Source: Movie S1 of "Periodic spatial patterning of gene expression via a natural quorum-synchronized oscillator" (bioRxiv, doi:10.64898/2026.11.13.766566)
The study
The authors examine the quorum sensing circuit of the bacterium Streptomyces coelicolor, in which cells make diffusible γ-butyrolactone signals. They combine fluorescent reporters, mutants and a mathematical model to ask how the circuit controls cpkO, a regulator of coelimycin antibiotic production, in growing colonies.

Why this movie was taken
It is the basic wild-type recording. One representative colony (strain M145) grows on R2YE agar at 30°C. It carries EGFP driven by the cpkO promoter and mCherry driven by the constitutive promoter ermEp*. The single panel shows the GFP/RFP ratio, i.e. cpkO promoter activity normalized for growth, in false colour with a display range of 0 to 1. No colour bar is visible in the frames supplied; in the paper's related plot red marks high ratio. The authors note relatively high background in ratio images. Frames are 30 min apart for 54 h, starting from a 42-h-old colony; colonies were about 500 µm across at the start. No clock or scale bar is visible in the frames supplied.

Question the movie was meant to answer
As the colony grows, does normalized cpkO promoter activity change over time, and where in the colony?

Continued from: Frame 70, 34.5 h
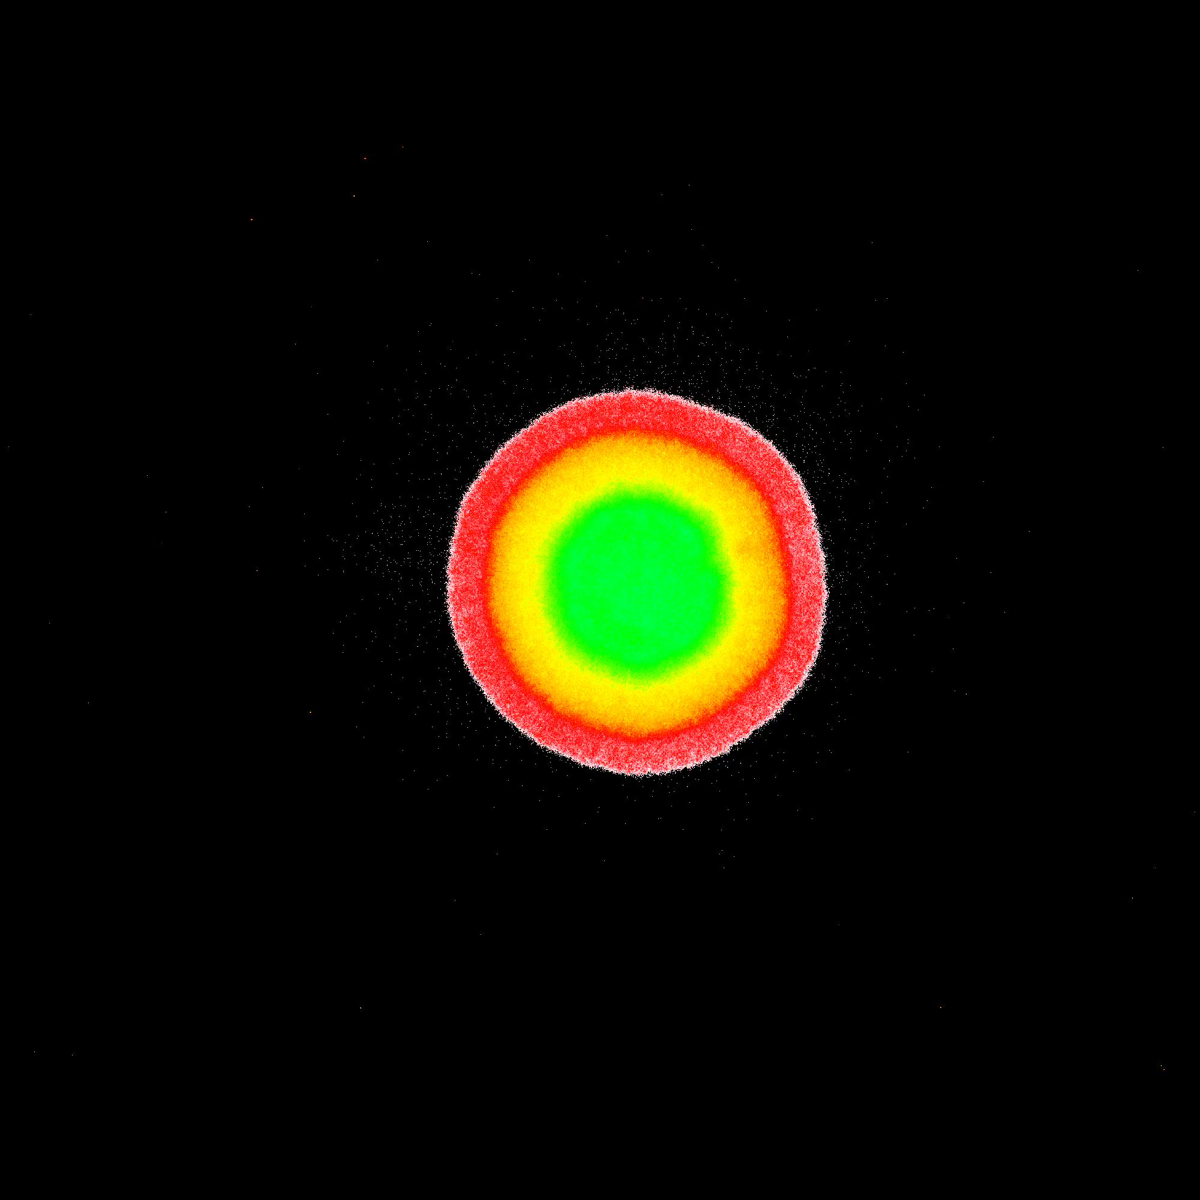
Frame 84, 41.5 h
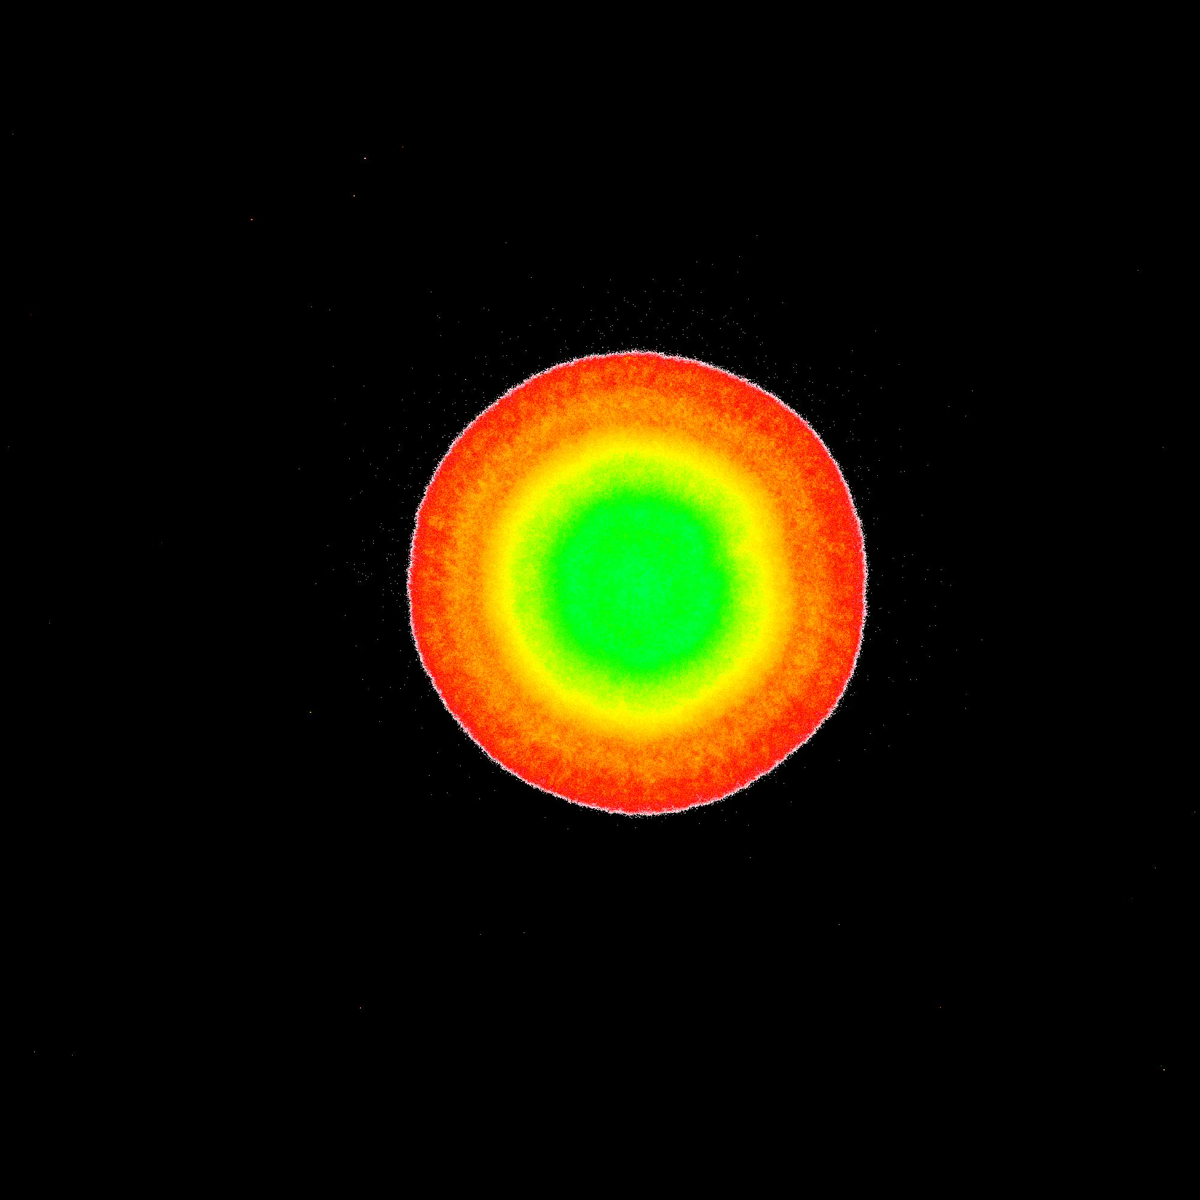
The colony ends its third pulse of normalized cpkO reporter output and may be beginning a fourth in its newest mycelium. In the young outer ring, the EGFP/mCherry ratio holds near its peak until about 36 h, drops clearly by 37 h and keeps falling to 41 h. The older annulus inside slips only slowly until about 39 h, then declines faster, while the core barely moves. Older hyphae may respond weakly and late, or their stored reporter may mask the change.

At 41.5 h the ratio is higher again in a band of mycelium formed since about 36 h, roughly 10.5 h after the third rise began. Its hyphae had shared the earlier fall, so being young and thin does not alone keep the ratio high, which weakens the low-mCherry explanation. Renewed ScbR-family repression, then SCB-driven release, could produce such cycles, but growth dilution may contribute to the falls. This last rise rests on a single frame, in which the whole colony steps up slightly and background speckle collapses. The step is two to four times larger in the young band than in the core, but an imaging shift could account for part or all of it.

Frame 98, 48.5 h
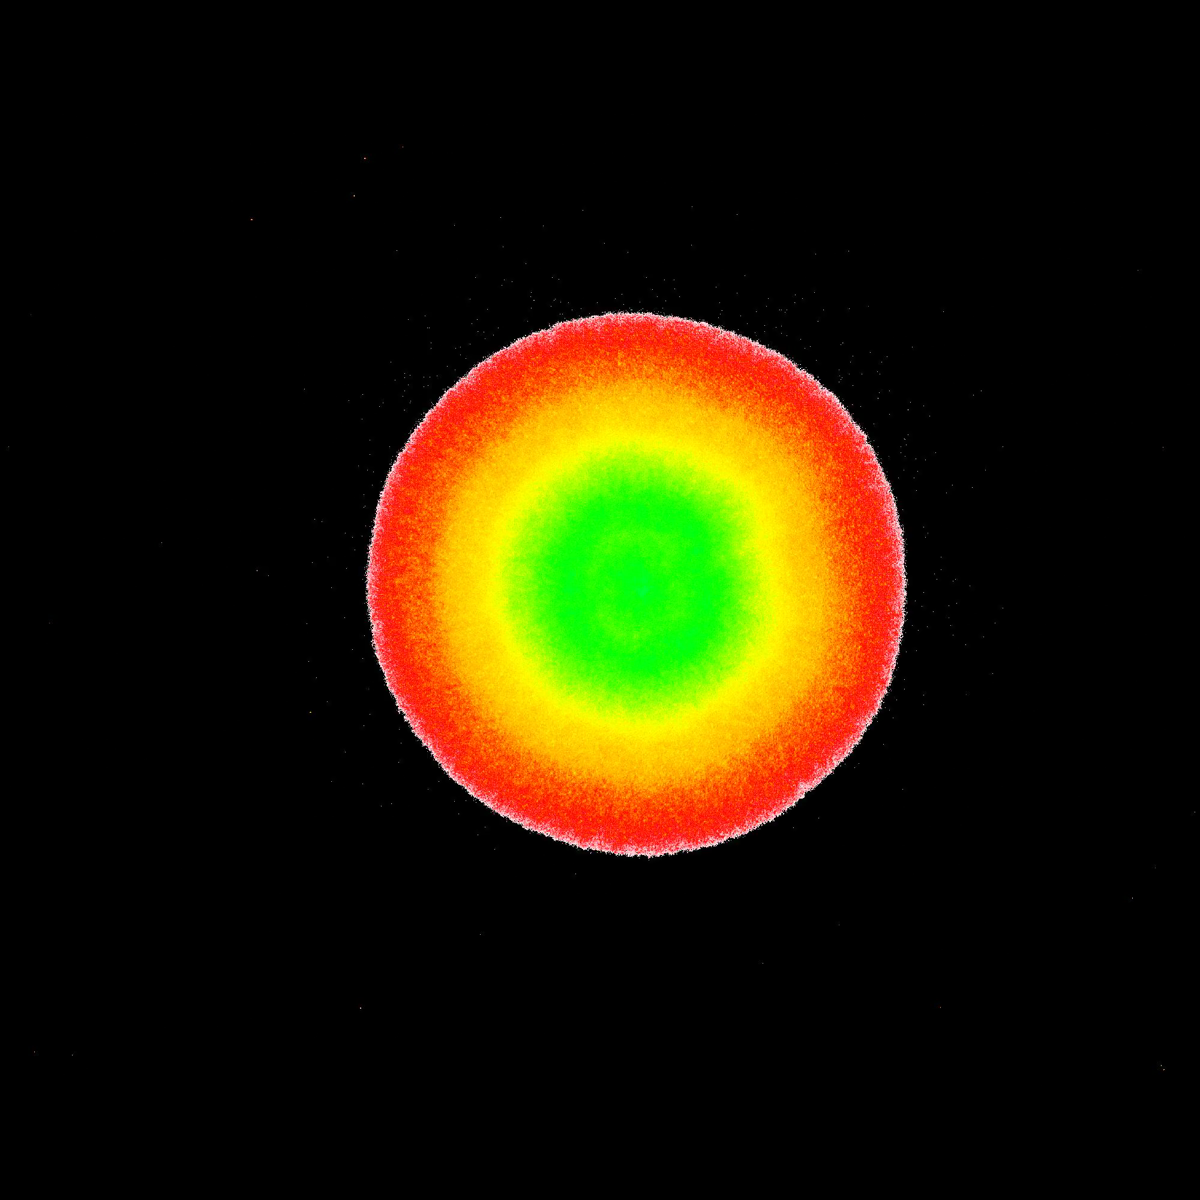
The colony goes through a fourth pulse of normalized cpkO reporter output, supporting the tentative rise at 41.5 h. In the young outer ring, the EGFP/mCherry ratio climbs, mostly after 43 h, to a peak near 45 h, about 10 h after the third and at a similar height. It eases by 46 h and is clearly lower by 48.5 h. The ring's inner boundary lies close to where the margin stood at about 37.5 h, after the third pulse had begun to fall, so only mycelium formed since then responds strongly.

The margin advances steadily throughout, at roughly 33 µm per hour, so a change in radial growth does not explain this fall. Renewed ScbR-family repression remains plausible, although stable EGFP still needs dilution, or continued mCherry accumulation, for the ratio to drop.

Background speckle builds to 44 h and collapses at 44.5 h, and in that frame the ratio steps up everywhere, most in the ring. Imaging therefore sharpens the peak, but the ring was already climbing at 43–44 h while the older annulus stayed level or fell. That annulus declines overall, while the core ends slightly higher. Much of the core's gain comes in colony-wide steps at 44.5 and 47 h, so it may be imaging rather than a weak delayed response or mCherry loss from ageing hyphae.

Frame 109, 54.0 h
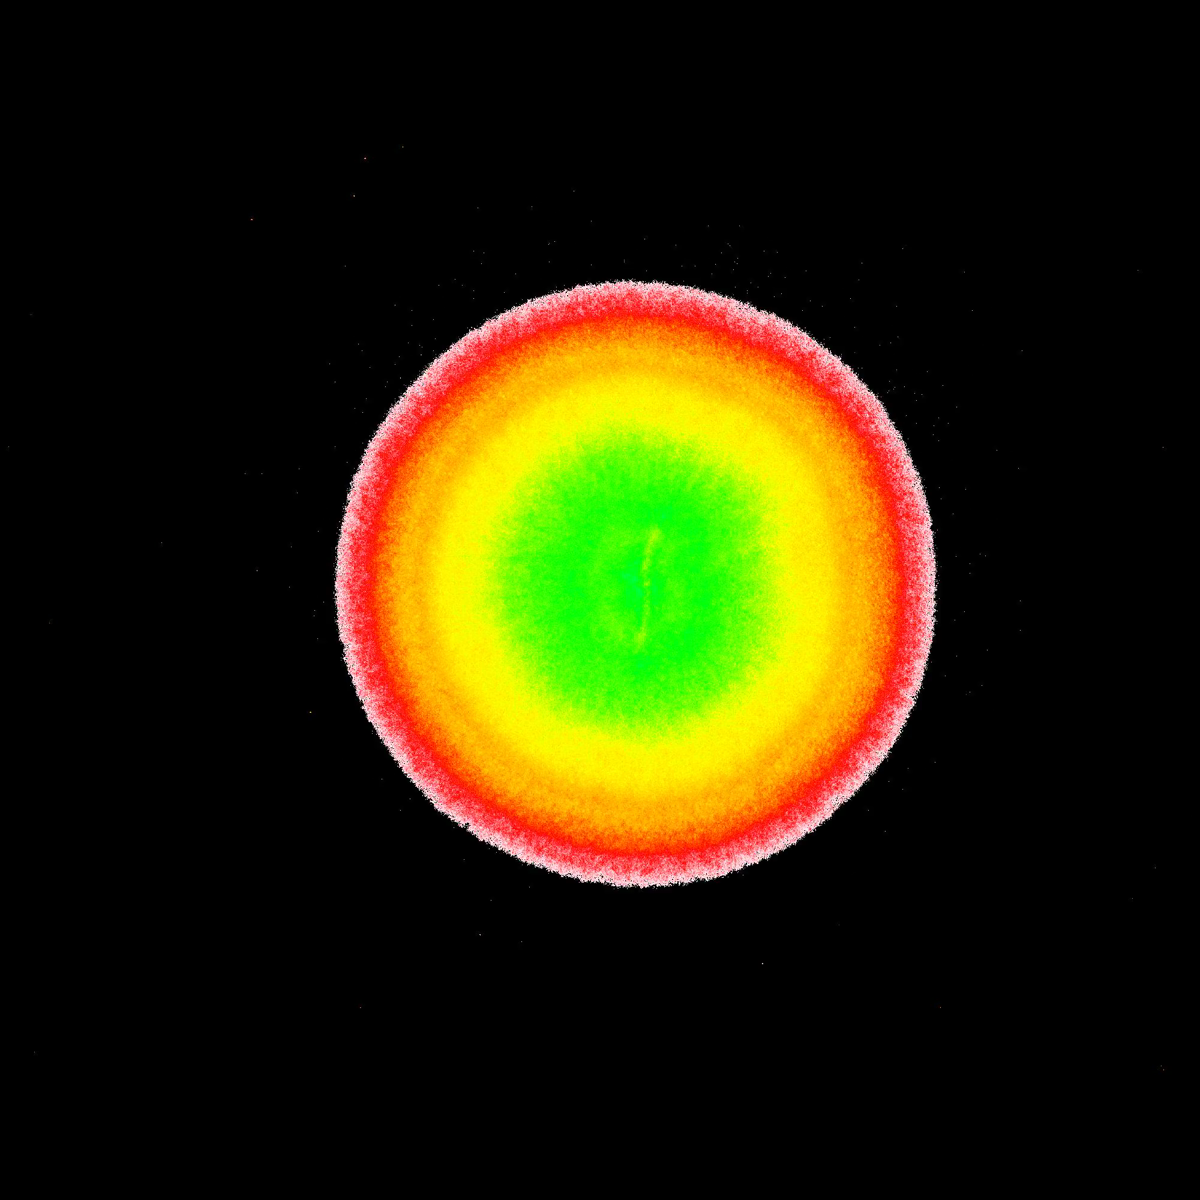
The colony finishes its fourth pulse of normalized cpkO reporter output and begins a fifth in its newest mycelium. The outer ring's EGFP/mCherry ratio falls until about 51 h. At 52 h it steps up at the margin, and it keeps climbing there to 54 h, nearing the top of the apparent display range in the outermost hyphae. The high zone is mycelium formed largely since about 48 h. The 52 h step includes a small colony-wide imaging shift, but the later climb at the margin occurs while hyphae just inside, which responded to the fourth pulse, keep declining. The low core widens slightly.

Five rises have now begun about 10–12 h apart, each with its strong zone displaced outward. Delayed negative feedback, with SCBs lifting ScbR-family repression until it returns, could produce this rhythm, while dilution helps each fall. The ratio shows neither SCBs nor repressors, and one colony cannot exclude an external rhythm. The fifth peak lies beyond the recording.

A thin streak of raised ratio appears across the core from 52 h, first towards its two ends, and has joined up by 54 h. It is probably a fold or crack in crowded old mycelium, where altered thickness could distort the ratio, so I would not read it as promoter activation.

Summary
This *Streptomyces coelicolor* colony grows outward by hyphal extension, so newer mycelium surrounds older mycelium. From other work, ScbR represses the cpkO promoter until SCBs release it, and ScbR2 is proposed to restore repression later [PMC6667686]. Over 54 h the colony widens about sevenfold, advancing radially at just under 30 µm per hour on average.

The EGFP/mCherry ratio first falls from the centre outward by 7 h. It then rises repeatedly, starting near 8, 19, 31, 41.5 and 52 h. The first four pulses peak near 10.5, 23.5, 34.5 and 45 h, and the fifth is unfinished. Each strong zone lies farther out, while older mycelium responds weakly and settles into a widening low core.

Delayed negative feedback, with SCBs lifting repression that later returns, could produce this rhythm, but neither SCBs nor repressors are visible. Intracellular coelimycin precursors also feed back negatively on the cluster in other work [PMC11632069]. Continued mCherry accumulation and EGFP dilution probably shape the falls, so the ratio follows transcription with a lag.

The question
Yes: the normalized reporter changes over time, in pulses about 10–13 h apart and strongest in the young periphery. The 28.0 h frame shows the outer annulus late in its second fall, 41.5 h shows the possible start of the fourth rise, and 54.0 h shows the fifth in the newest mycelium. The rises and falls themselves rest on the intervening frames.

The movie answers clearly for ratio timing and location, but only partly for promoter activity. Persistent EGFP, separate channels not shown and faint signal at the margin limit that step. Small colony-wide steps in ratio, coinciding with sudden drops in background speckle, occur at 34, 41.5, 44.5, 47 and 52 h, among others. They blur the exact onset of the later rises and explain much of the apparent response of the core, but not the opposite trends of ring and interior between steps. One wild-type colony cannot establish the mechanism or exclude an external rhythm.

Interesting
First, outer hyphae of different ages rise nearly together around the circumference in the second pulse. A diffusible cue or a plate-wide environmental rhythm could synchronize them. I am fairly sure of the synchrony, not its cause. Imaging colonies of different ages side by side, adding SCBs locally and logging temperature would separate these.

Second, strong responses stop at nearly fixed boundaries. For the second to fifth pulses, each boundary lies close to where the margin stood about 2.5–3 h after the previous peak. Mycelium that lived through one pulse may be damped for the next, or may simply have aged. I am confident of the zoning, but stored reporter could mask responses in old hyphae. Destabilized EGFP, or cpkO transcripts measured from dissected rings, would test this.

Third, one flank carries a patch of slightly raised ratio along the same radius through the first two pulses, and only faintly by the third. The margin there trails its neighbours by roughly 30 µm and later nearly catches up. Slower local outgrowth or thickness could explain it, and so could a lineage sector, though its fading argues against a lasting one. My confidence is low. Separate channels, and subculturing and sequencing that flank, would help.

